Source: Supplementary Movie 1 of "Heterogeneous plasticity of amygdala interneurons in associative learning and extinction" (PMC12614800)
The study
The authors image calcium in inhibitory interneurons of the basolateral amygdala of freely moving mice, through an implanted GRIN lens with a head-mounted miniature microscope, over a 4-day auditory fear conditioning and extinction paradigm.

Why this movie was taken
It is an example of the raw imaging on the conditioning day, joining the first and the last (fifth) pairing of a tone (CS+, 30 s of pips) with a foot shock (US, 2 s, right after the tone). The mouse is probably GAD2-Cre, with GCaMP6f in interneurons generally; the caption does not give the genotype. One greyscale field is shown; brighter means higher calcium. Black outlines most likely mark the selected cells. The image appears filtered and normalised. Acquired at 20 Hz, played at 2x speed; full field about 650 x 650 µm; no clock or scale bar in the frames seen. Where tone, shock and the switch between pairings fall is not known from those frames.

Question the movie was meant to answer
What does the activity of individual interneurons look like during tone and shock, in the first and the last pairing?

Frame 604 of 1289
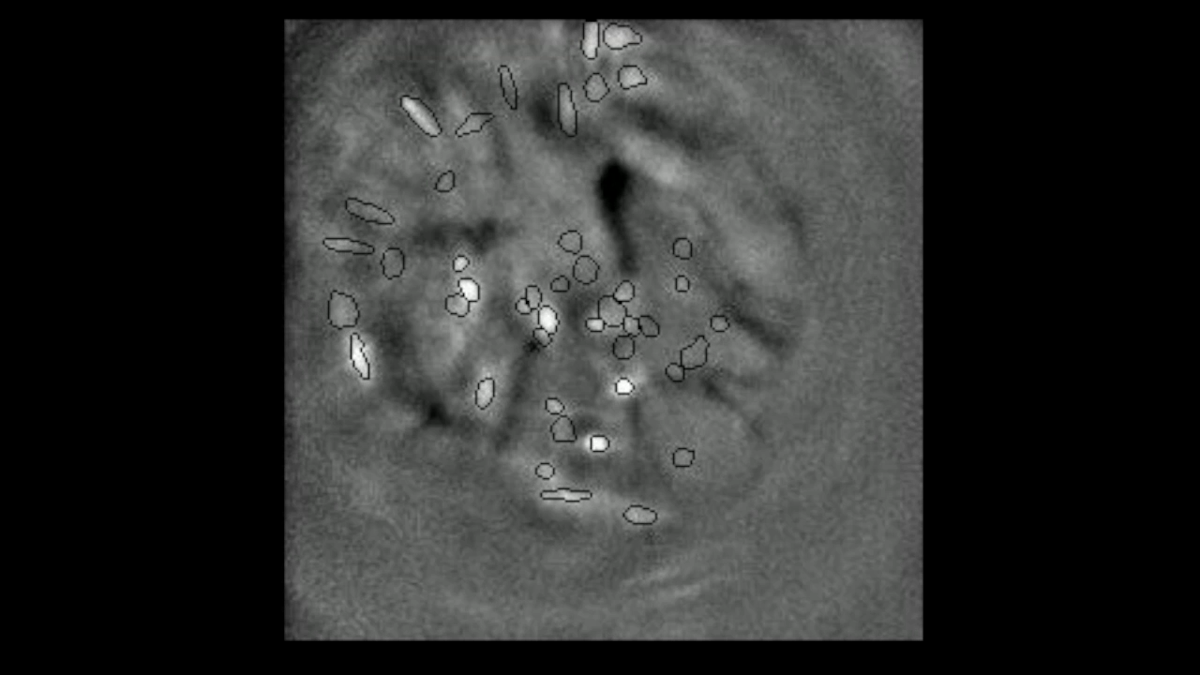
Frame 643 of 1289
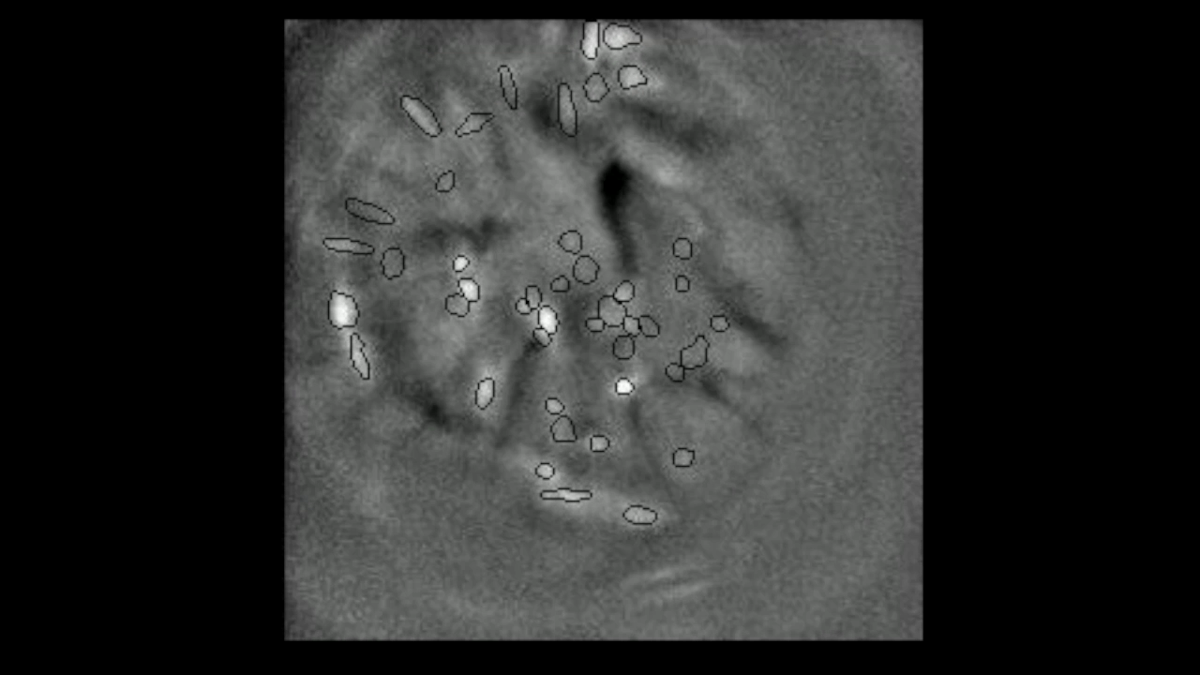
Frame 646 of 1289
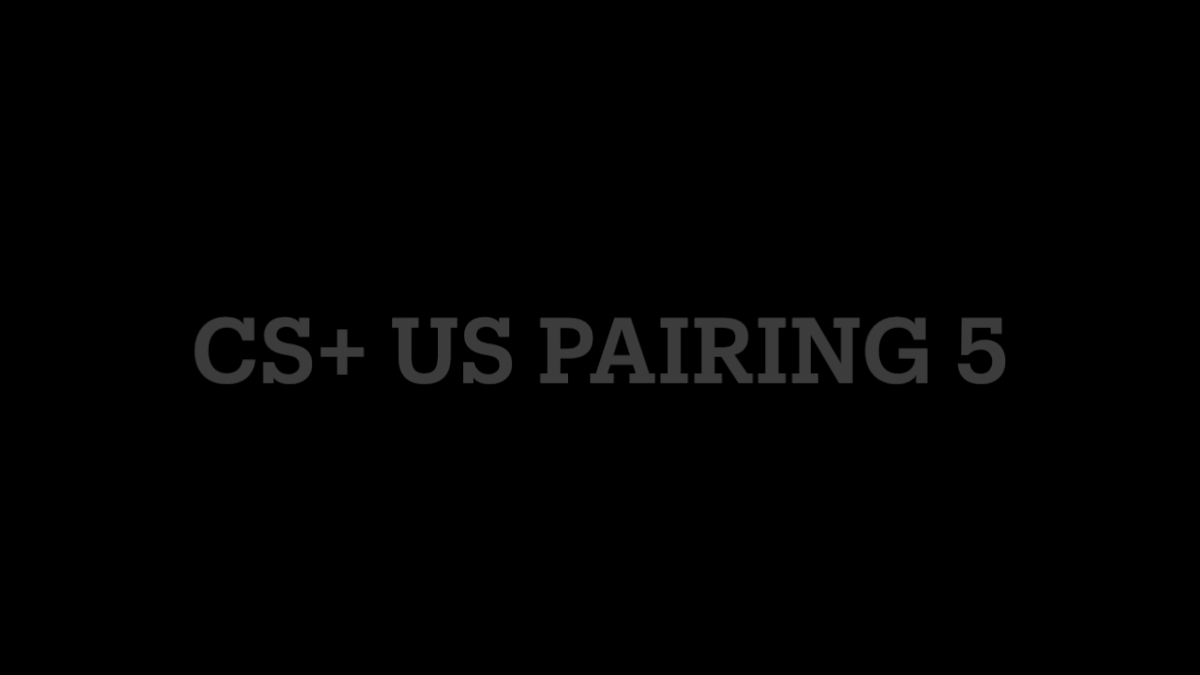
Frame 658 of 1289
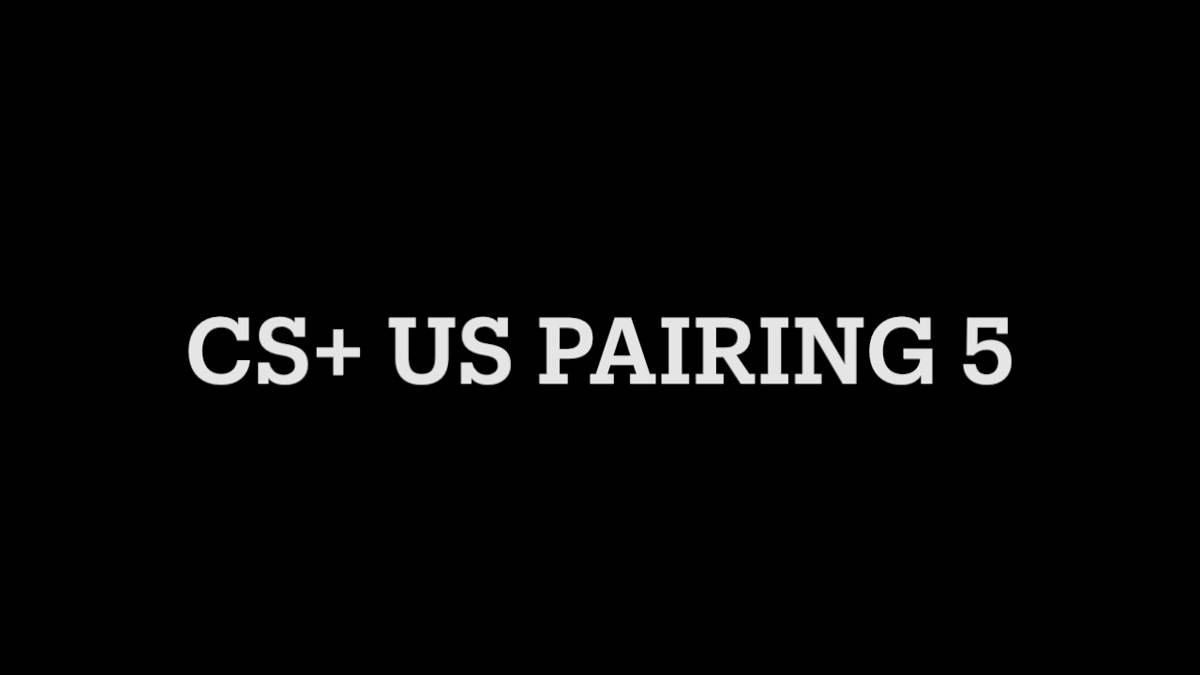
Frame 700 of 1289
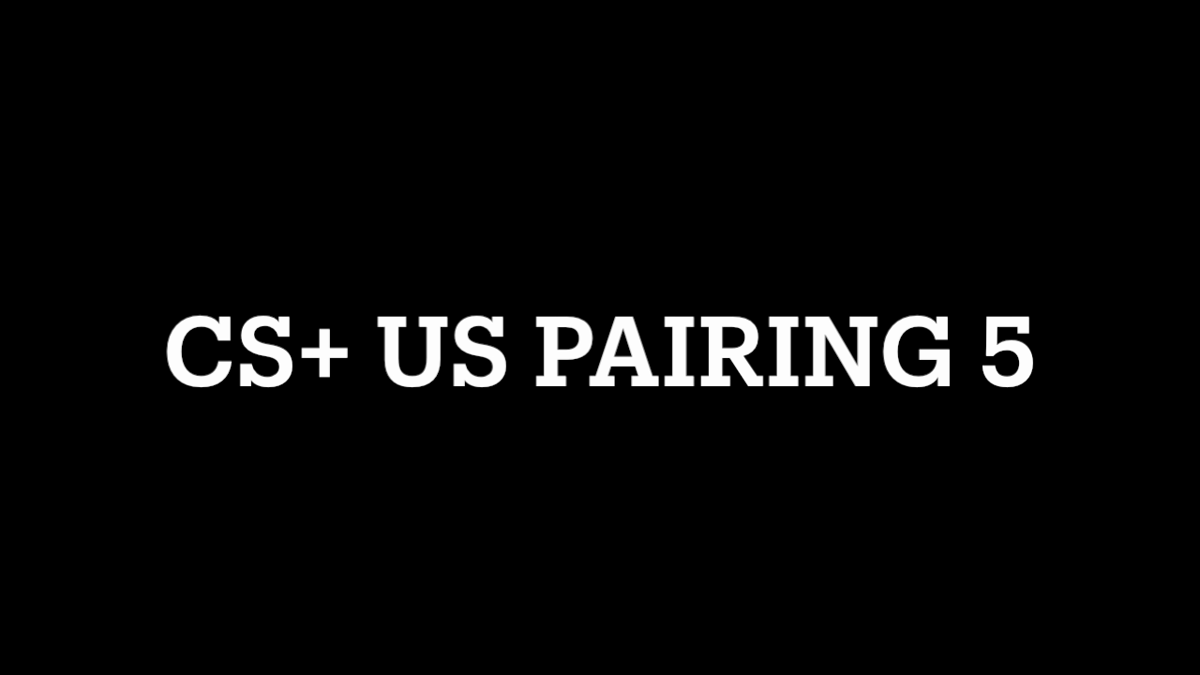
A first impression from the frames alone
One cell's response moves from after the first shock to before the fifth. Seen: in pairing 1 this cell is dim during the shock and at 604, then strongly bright at 638-643, seconds after offset. In pairing 5 it is near background at 1185 but already raised at 1213, early in the shock, and it brightens further through 1288. The earlier notes place the start of this rise in about the last second of the tone. Inference: the activity may have moved earlier as the shock became predictable. A spontaneous rise that happened to fall there is equally possible from one trial. A late rise also remains in pairing 5, so only part of the response would have moved.

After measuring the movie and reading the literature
One cell brightens before the fifth shock
In a film of a mouse's amygdala, one of 43 measured inhibitory cells lit up about a second after the first shock ended but one to two seconds before the fifth shock began; with one trial of each, this cannot be told from a rise that fell there by chance.

The tests that would settle whether this cell learned to anticipate the shock cannot be run here. Pairings 2-4, CS- tones, omitted shocks and behaviour are all absent, and there is no second movie.

What is seen holds up, for 1 of 43 measured cells and one trial of each pairing. In pairing 1 the cell dips slightly during the shock, starts to rise 1-1.4 s after it ends, and is still climbing at the cut. In pairing 5 it starts 1.2-2 s before the shock and stands 10-23 standard deviations above baseline just before it. It rises again afterwards. The early signal fills this outline alone, the neighbour is flat, the field does not move, and fast-responding cells start 0.2-0.6 s after the icon. Shock 5 did not cause the start of this rise.

Why it happened is open. Against learned anticipation: ten other two-second windows, in eight other cells, hold a rise at least as large, so about 0.4 is expected somewhere among 43 cells in any such window, and the cell was chosen after it was seen. The paper's map of this same animal fills this cell for CS+ and CS- but not for the shock. Filled means significant in at least three of five trials. By my approximation, at most one of the unseen shocks 2-4 qualified. That does not fit a dependable shock response sliding earlier.

Against the chance reading: the cell was otherwise quiet (next largest rise 5.5 against 19). Only two of 43 cells began to rise after shock 1 ended, so a coincidence in one of them is about 2%. The other large rises are clustered, and none ends in the last five seconds of a tone. The cell also climbs through tone 5, third steepest of 43, which favours growing tone-related activity. Finally, an anticipatory rise would raise the baseline of the paper's shock test and hide itself.

I favour a rise not timed by the expected shock (about 50%), then tone-related growth (25%), then anticipation (12%). None is demonstrated.

The paper reports late post-shock cells, growing shock responses and growing CS+ responses (Figs 3, 4). I found no onset-timing analysis in the figures opened (1-6, 8, S3). Outcome-to-cue shifts are known for other amygdala signals (PMC7529459; PMC13684785). What remains new is one cell's timing in two trials. This cell's traces in pairings 2-4 and at the ends of CS- tones, which the authors hold, would decide it.

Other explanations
1. Tone-related activity that grew within or across tones, not timed to the shock (about 25%). For: filled CS+; third steepest climb in tone 5, none in tone 1; the paper has a CS+ 'Up' group, 63 of 297. Against: filled for CS- too; one trial; most of the rise is in the last 2 s, not from tone onset.

2. Learned anticipation, the response moving from after the shock to tone end (about 12%). For: direction is right, 2% coincidence figure above. Against: 1 trial, 1 of 43 cells, weak US responses across trials, later rise still present.

3. Movement or release from freezing (counted within the favoured explanation). For: many interneurons rise at movement onset, on test/extinction days (Fig. 6). Against: field motion does not increase before shock 5, though that is a weak proxy and no behaviour is filmed.

4. Artefact: focus, motion, bleed, late icon (about 5%). Against: spot-shaped difference, flat neighbour, steady registration, other cells timed to the icon.

5. Other, such as network rebound (about 8%): untested.

The pairing-1 rise resembles the paper's 'US off' shape (Fig. 3d), but the cell did not meet the US criterion for entering that group.

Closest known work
Nearest: PMC12614800 (source; opened). Same animal and cell map; post-US, growing-US and growing-CS+ groups. Left as new: only the onset time of one cell in two trials.

PMC7529459 (opened, passages): BLA acetylcholine and principal-cell calcium move from reward retrieval to predictive cue. Differs: reward, bulk signals, not interneurons.

PMC13684785 (preprint; opened, passages): enkephalin signal in lateral amygdala shifts from shock to cue over auditory fear conditioning. Differs: peptide sensor, shift to the cue rather than a single-cell rise at tone end.

PMC11041652 (opened, passages): single lateral habenula neurons change cue responses in cue-airpuff learning. Differs: region and measure.

PMC13496207 (not opened, abstract only): cortical ramps occur without learning, so a ramp need not be prediction.

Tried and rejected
Automatic outline segmentation failed, so 43 hand-placed discs were used; the paper counts 44 cells. A syntax error and a failed registration argument (second half) were rerun. Motion, neighbour bleed and a late icon were tested as causes of the early rise and rejected. My first verdict of 'not supported' leaned on the field-wide base rate; listing the events showed clustering and a 2% figure for late-onset cells, so it is now 'cannot tell'. Matching the cell to a row of Fig. 1f was not possible. Searches found no direct match in titles and abstracts.

